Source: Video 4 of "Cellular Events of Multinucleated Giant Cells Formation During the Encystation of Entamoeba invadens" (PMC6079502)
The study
The authors starve the reptilian parasite Entamoeba invadens (strain IP-1) in low-nutrient, glucose-free medium so that it forms cysts in vitro, and use microscopy to study the rare multinucleated giant cells (MGC) that appear in these cultures.

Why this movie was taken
It is part of the description of how live MGC behave when compressed between slide and cover slip (the text links this movie to that condition; the caption does not state it). It is a single-panel, greyscale transmitted-light time-lapse from an inverted microscope, with no fluorescent marker mentioned. According to the caption, the field contains MGC, ordinary trophozoites and cysts; the MGC are the very large cells. The printed clock runs from 00:00 to 04:50 min (read as minutes:seconds). No scale bar is visible in the frames supplied; many stored frames are repeats.

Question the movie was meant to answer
How do the shape, position and number of the giant cells change, if at all, over a few minutes under these conditions?

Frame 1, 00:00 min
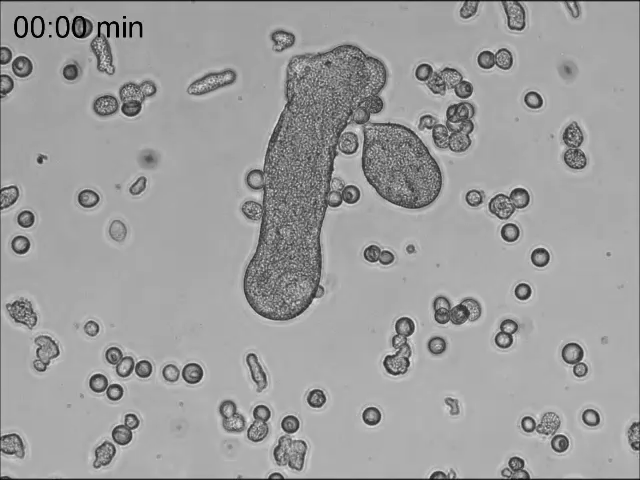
This starved culture of Entamoeba invadens holds cells taking different routes under the same stress. Trophozoites normally crawl as contractile actomyosin cortex pressurises the cytoplasm and drives it into pseudopods; deprived of glucose and nutrients, many round up, aggregate and build a chitin-rich wall to become cysts. A few instead fuse within aggregates into multinucleated giant cells (known from other work, PMC7379229), whose cortex must shape and move a far larger volume of cytoplasm. The movie tests whether these giants hold their form, travel, merge or divide over about five minutes, probably while flattened under a cover slip.

Two giants are present now. The larger is stretched into a column many trophozoites long, with broad lobes at one end and a smooth, rounded bulb at the other, so it is probably polarised for amoeboid movement, though one frame cannot say which end leads. The second is a teardrop whose tip points at its neighbour; it may have just separated, be making contact, or simply be trailing a tail. Both are filled with granular cytoplasm, broken in the larger one's bulb by a paler oval of unknown identity; nuclei are not resolved. Around them, irregular or elongated cells look like trophozoites, while smooth round ones are cysts or rounding precysts, several resting against the large giant's flanks without visible evidence of fusion or engulfment.

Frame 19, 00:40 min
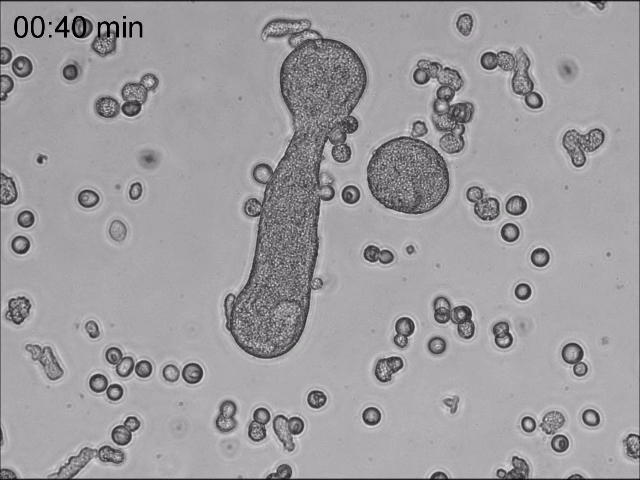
The large giant is stretching in two directions, and a waist is forming between its ends. The smooth bulb advances steadily, while the formerly lobed end draws its lobes in, rounds up and edges the opposite way, by only about a sixth of the bulb's advance. The waist beside it narrows by nearly half. Small cells along the flanks hardly shift, so the bulb is extending forward rather than the whole cell sliding. Probably cortical actomyosin squeezes cytoplasm from the shaft into both ends, each pulling as its own front. This could lead to mechanical division, but the neck is still broad and could refill.

The second giant loses its tip within about 20 seconds and becomes nearly circular, as cortical tension would produce once a tail or tether relaxes. That argues against it reaching for its neighbour; recent separation remains a guess.

Crawling trophozoites now touch both ends of the large giant, without visible fusion, while most cysts stay put. The paler oval rides forward with the bulb, so it moves with the cytoplasm.

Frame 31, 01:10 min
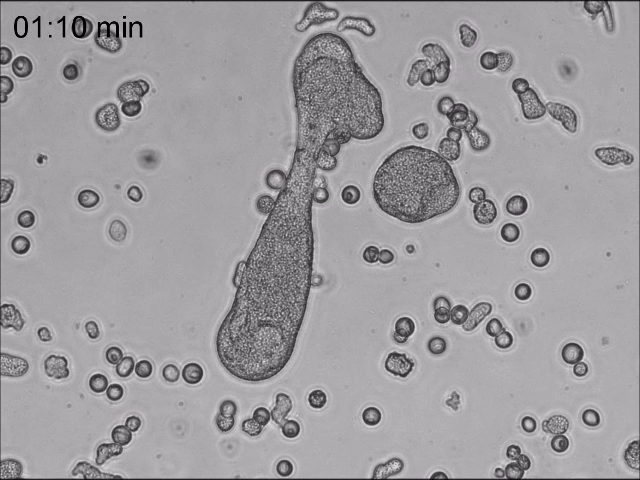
The large giant keeps pulling apart: its waist narrows by another third or so into a neck, while the smooth bulb pushes on away from it. Cytoplasm is probably being squeezed out of the neck by cortical contraction and drawn out by the two ends, but the neck remains continuous, so this is not yet division.

The opposite end redistributes its contents. It first swells sideways toward the second giant; by 01:10 a paler, granule-poor cap occupies its tip, set off by a dark arc. The outer margin of the tip has hardly moved, while the arc lies well behind it, so the cap opens mainly because dense cytoplasm draws back inside an existing outline, perhaps feeding the sideways lobe. That differs from a typical bleb, in which membrane lifts off the actin cortex and bulges outward, though a local gap between membrane and cortex could still be involved; the arc is probably the edge of the withdrawn cytoplasm or its contracting cortex. The second giant gains a faint internal arc and a low bulge on its far side as it creeps away by about a seventh of its diameter, perhaps starting to move.

Cysts or precysts beside the neck follow its retreating surface inward, suggesting adhesion; fusion is not seen.

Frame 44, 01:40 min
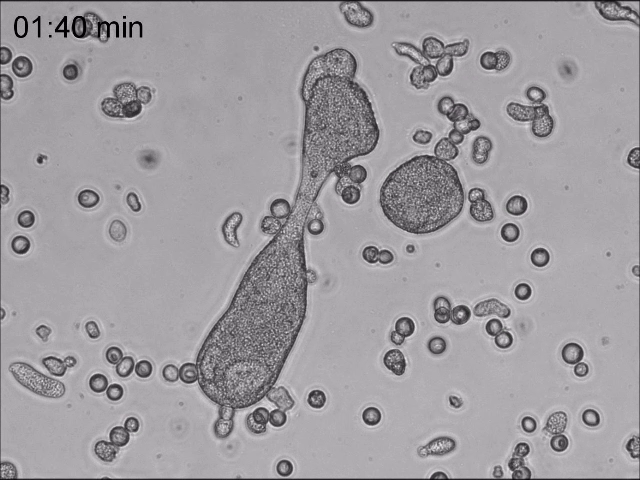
The large giant is now dominated by one front. Its smooth bulb advances steadily, carrying the pale oval with it. The opposite end holds its place until about 01:20, then retreats the same way, so the cell lengthens only slightly (about 5%). That end behaves for the moment like a rear: the margin of its pale cap and the dense cytoplasm behind it draw back together, and the cap narrows and folds. Folding is what a slack, emptied surface would do, as in the uroid where amoebae gather surplus membrane, although the cap's fate is still open.

The neck thins further and sits closer to the bulb, consistent with cortical squeezing plus traction; it remains continuous, so there is no division. Cysts or precysts beside it now travel forward by about the bulb's own advance, strengthening the case for adhesion. A trophozoite crawls free of the flank, showing that contact can be reversible.

The second giant loses its arc and bulge and rounds up, yet it keeps creeping away from its neighbour by about another seventh of its diameter. Slow displacement without an obvious front suggests weak, poorly polarised movement.

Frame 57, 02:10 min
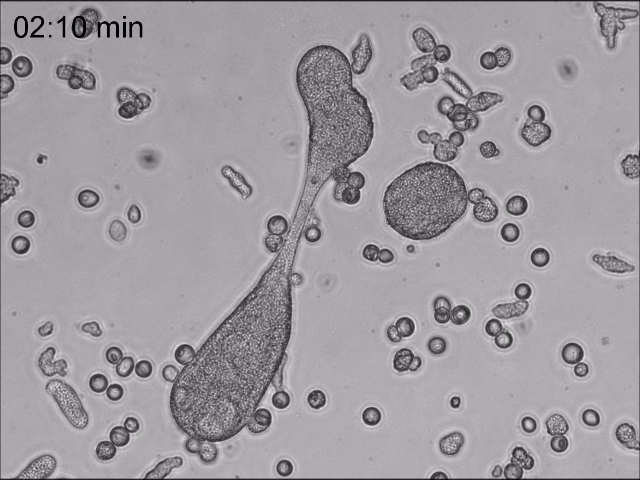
The large giant resumes two-way stretching, as its formerly passive end revives while the smooth bulb keeps advancing and carries the pale oval along. Granular cytoplasm refills the pale cap: the dark arc remains at 01:50 but has gone by 02:00, leaving a smooth, rounded lobe. The margin of the tip barely moves during the refill and only then edges outward. Cytoplasm therefore returns first into space it had left, probably pushed by renewed contraction elsewhere once the boundary at the arc gave way, and that end then becomes a front again rather than a folded rear. The whole cell lengthens by about a tenth.

The neck becomes longer and thinner but stays continuous. Both ends probably pull on it while cortical tension squeezes cytoplasm out, so division remains possible but unseen. Cysts or precysts beside it move forward by half the bulb's advance or less, as expected if they adhere to a stretching surface.

The bulb pushes some small cells ahead and slides past others; a pale, amoeboid cell is drawn into a strip along its flank, without clear engulfment. The second giant flattens slightly and its creep slows.

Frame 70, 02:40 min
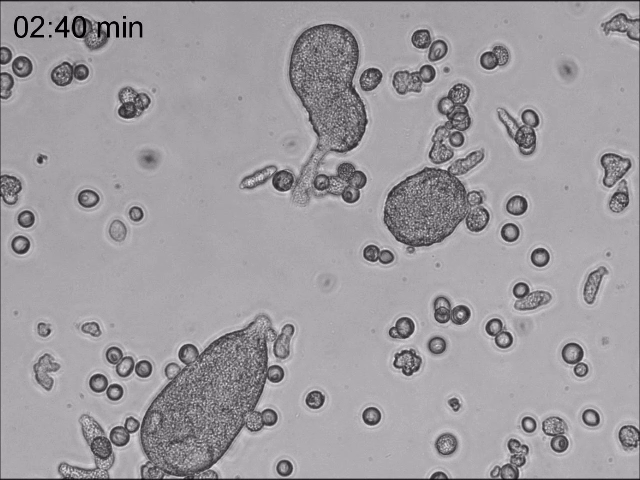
The large giant has divided mechanically: its neck stays continuous through 02:30, slightly thinner and longer as the smooth bulb advances, then has parted by 02:40. Opposed traction probably stretched it until cortex and membrane failed, and both stumps recoiled within 10 seconds, showing that the neck was under tension. One piece keeps a pale, granule-poor stalk, while the other pulls back to a short, blunt tip. Both bodies retain dense cytoplasm with no obvious spill, so the membranes probably resealed quickly. Each becomes shorter and rounder as cortical tension takes over.

Cysts or precysts beside the neck are swept along with the recoiling stalk, strong support for adhesion. In other *E. invadens* cultures, "midwife" neighbours cut such bridges by crossing them (PMC6562445). Here one trophozoite crawls near the neck and ends close to the stalk, and another creeps along the bulb piece's flank and lies by its blunt tip after the break. Neither is seen crossing the neck, but the break falls between images 10 seconds apart, so help cannot be fully excluded. Whether nuclei were shared out is unresolved. The second giant stays separate and barely moves, so there are now three giant bodies.

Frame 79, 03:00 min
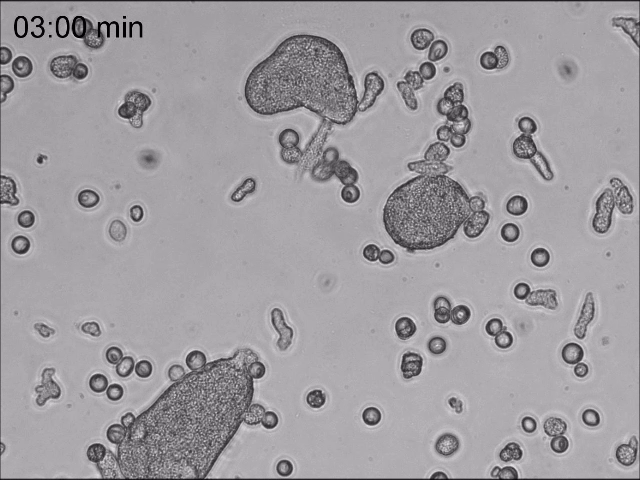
Both products of the split are now moving as independent amoebae, so the parting is holding: the gap between their broken ends widens by about half and no bridge re-forms. The stalked piece repolarises. A broad, smooth lobe swells from one side of its body, roughly across the old stretching axis, while its opposite end draws in. Contractile cortex at the rear is probably driving granular cytoplasm towards a locally weaker cortex. This front replaces the brief rounding I described after rupture.

The stalk is towed rather than absorbed, keeping about the same length and remaining pale. Its frayed end suggests retraction fibres, and adhering cysts or precysts still travel with it. The other piece advances beyond the field, its pale stump trailing like a uroid, while several flank cells stay nearly in place as it slides past.

The trophozoite near the stalk shortens and moves away, adding nothing to the midwife case. The second giant barely changes.

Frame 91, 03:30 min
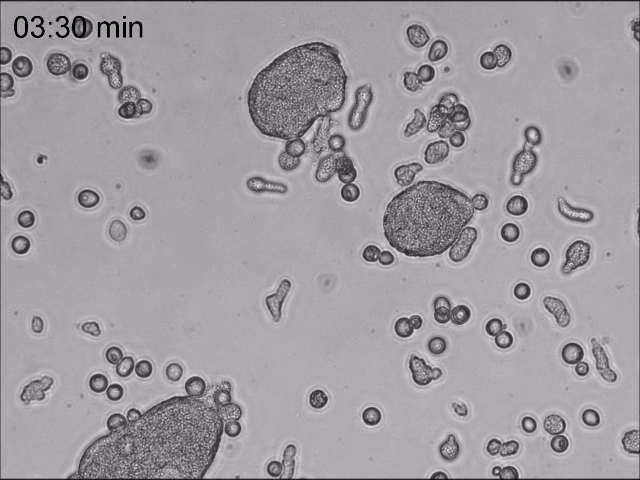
The stalked daughter is turning back on itself. Its new lobe swings from sideways to the stalk side, so the body curls into a kidney shape around the stalk's base. Cytoplasm is probably still being squeezed into this front as the opposite flank contracts; dark creases inside the outline suggest a buckled, slack surface. The lobe reaches a round cyst and the granular cell beside it by about 03:10 and nudges them slightly, with no engulfment visible.

The stalk, which I said was not being absorbed, now shortens by roughly a quarter and grows ragged, so slow retraction, with some cortex or membrane perhaps left behind, looks likelier. One round, granular cell that had been carried beside it elongates between 03:20 and 03:30 like a trophozoite, so not every round passenger is a walled cyst; some can still move by themselves.

The other daughter keeps moving out of the field. Its pale stump shrinks and several small cells travel with that rear end, while another is left behind, as expected if adhesion varies from cell to cell.

The second giant creeps on by about a tenth of its diameter while trophozoites crawl along its surface without visible fusion. The giants stay separate, so the split still holds.

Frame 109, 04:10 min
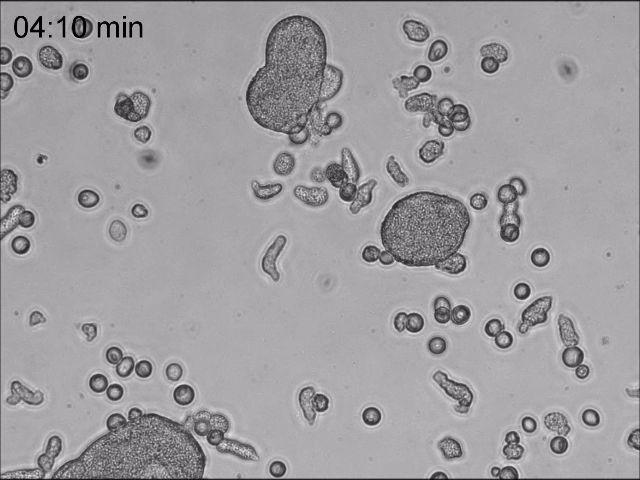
The stalked daughter abandons its turn and throws out a new front on the side away from the stalk, so "turning back on itself" described only a passing phase. By 03:50 a pale, granule-poor cap appears on its stalk-side flank behind a dark arc, and it deepens by 04:00. As at the tip before division, the outer margin bulges only slightly; most of the cap opens because dense cytoplasm draws back. It has not refilled. Instead, between 04:00 and 04:10 a broad, smooth lobe full of granular cytoplasm surges out from the neighbouring margin, which had looked smoother and paler just before, leaving the cell waisted. Such speed suggests bulk flow: the contracting cortex probably forces cytoplasm through a newly weakened patch, and the cap loses the competition for it.

The ragged stalk shortens further. A round granular cell and a cluster of others remain behind while two cysts or precysts stay at its base, so adhesion is partial. The granular cell that elongated earlier crawls away.

The other daughter keeps leaving the field, its stump nearly gone, and leaves a cyst behind its rear. The second giant withdraws its blunt tip from a small round cell and rounds up, while its creep brings its opposite side against a pair of stationary round cells; a trophozoite still touches it without visible fusion. No giants re-fuse.

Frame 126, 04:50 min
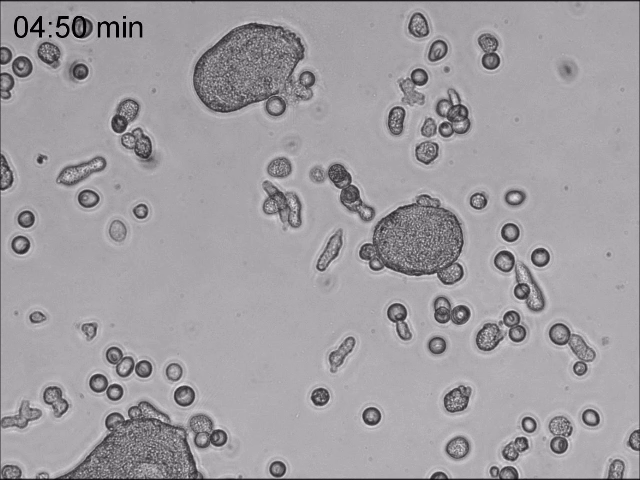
The stalked daughter ends the movie as one coherent, migrating amoeba. Its new lobe wins: by 04:20 the waist has gone as cytoplasm from the older lobe drains into it, while the pale cap crumples and disappears by about 04:30 without refilling, unlike the earlier one. After 04:30 the front swings to an adjacent flank and advances, still away from the stalk, and the opposite margin wrinkles. That is probably a uroid-like rear, where contraction folds surplus membrane as granular cytoplasm streams forward. The ragged stalk remnant and two cysts or precysts are towed behind, so adhesion outlasts several changes of direction.

The other daughter's rear narrows and flattens but scarcely advances, so its departure has slowed. Trophozoites climb onto this rear and onto the second giant and flatten there without visible fusion. The second giant is not idle: it nudges the pair of round cells in its path, and its slow creep since the start now adds up to almost one cell diameter.

Two giants have become three by mechanical division, with no re-fusion over the two minutes since the split.

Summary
Starved *Entamoeba invadens* giant cells behave here as oversized amoebae. Contractile actomyosin probably pressurises granular cytoplasm and drives it into lobes wherever the cortex weakens. A giant so large can support two competing fronts. From 00:00 to 01:10 the largest giant stretched between its ends and its middle narrowed to a neck. One end paused and retreated around 01:20–01:40, then two-way stretching resumed. The neck parted between 02:30 and 02:40. Both stumps recoiled without obvious cytoplasmic spill, so the membranes probably resealed quickly. No trophozoite was seen crossing the neck, although two lay near the broken ends. The daughters then moved independently. One travelled partly out of the field, then slowed after about 04:10. The other repolarised repeatedly, sending lobes sideways (03:00), toward its stalk (03:30) and finally away from it (04:10–04:50), while towing the shrinking stalk and attached small cells. The second giant lost its pointed tip early and mostly stayed rounded, creeping steadily by almost its own diameter as trophozoites crawled over it. No fusion of giants was seen.

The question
The movie answers this clearly for number, shape and position over five minutes, but only partly for mechanism. Two giants become three: one body stretches at 00:00, is necked by 01:10 and is two separate cells by 02:40, still apart at 03:30 and 04:50. Shape is highly changeable in the dividing giant and its daughters, less so in the second giant, which goes from teardrop to rounded. The daughters move in different directions, whereas the second giant creeps slowly and does not divide. Nuclei are not resolved, so their distribution is unknown. A companion movie of a giant moving in medium shows it staying in one piece for over an hour, and others have described giants as highly motile and prone to cytofission under confinement (PMC7379229). That fits a role for flattening, but compression is only inferred here and one cell per condition cannot prove it. The same work cites a block of cytofission, but not of fusion, by the myosin II inhibitor BDM, which supports a contractile mechanism.

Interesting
1. Pale, granule-poor caps open behind dark arcs while the cell's outer margin hardly moves, and they meet different fates: one refills by 02:00, another crumples by about 04:30. Dense cytoplasm probably draws back inside an existing outline, so these are not simple outward blebs; I am fairly sure of the withdrawal, unsure of what forms the arc. Imaging F-actin and membrane together, with and without myosin inhibition, would test this.

2. Some round cells move with the neck, recoil with the stalk and are towed to the end, while others are left behind, and one carried cell later crawls off like a trophozoite. Selective adhesion is likely, perhaps through galactose-binding lectins; free galactose blocks *Entamoeba* aggregation in culture (PMC7379229). I am fairly sure of the adhesion but not of the molecule. Adding free galactose, or labelling walls with calcofluor to learn which stage adheres, would test it.

3. The broken neck leaves a pale stalk while dense cytoplasm stays in the bodies. Granules, and perhaps nuclei, may be drained from the neck before rupture, limiting loss; uncertain here, though in a companion movie with labelled nuclei the long thin bridges hold little nuclear signal and the bodies hold unequal clusters. Nuclear and membrane dyes, plus an impermeant dye added during rupture, would reveal nuclear sharing and resealing speed.

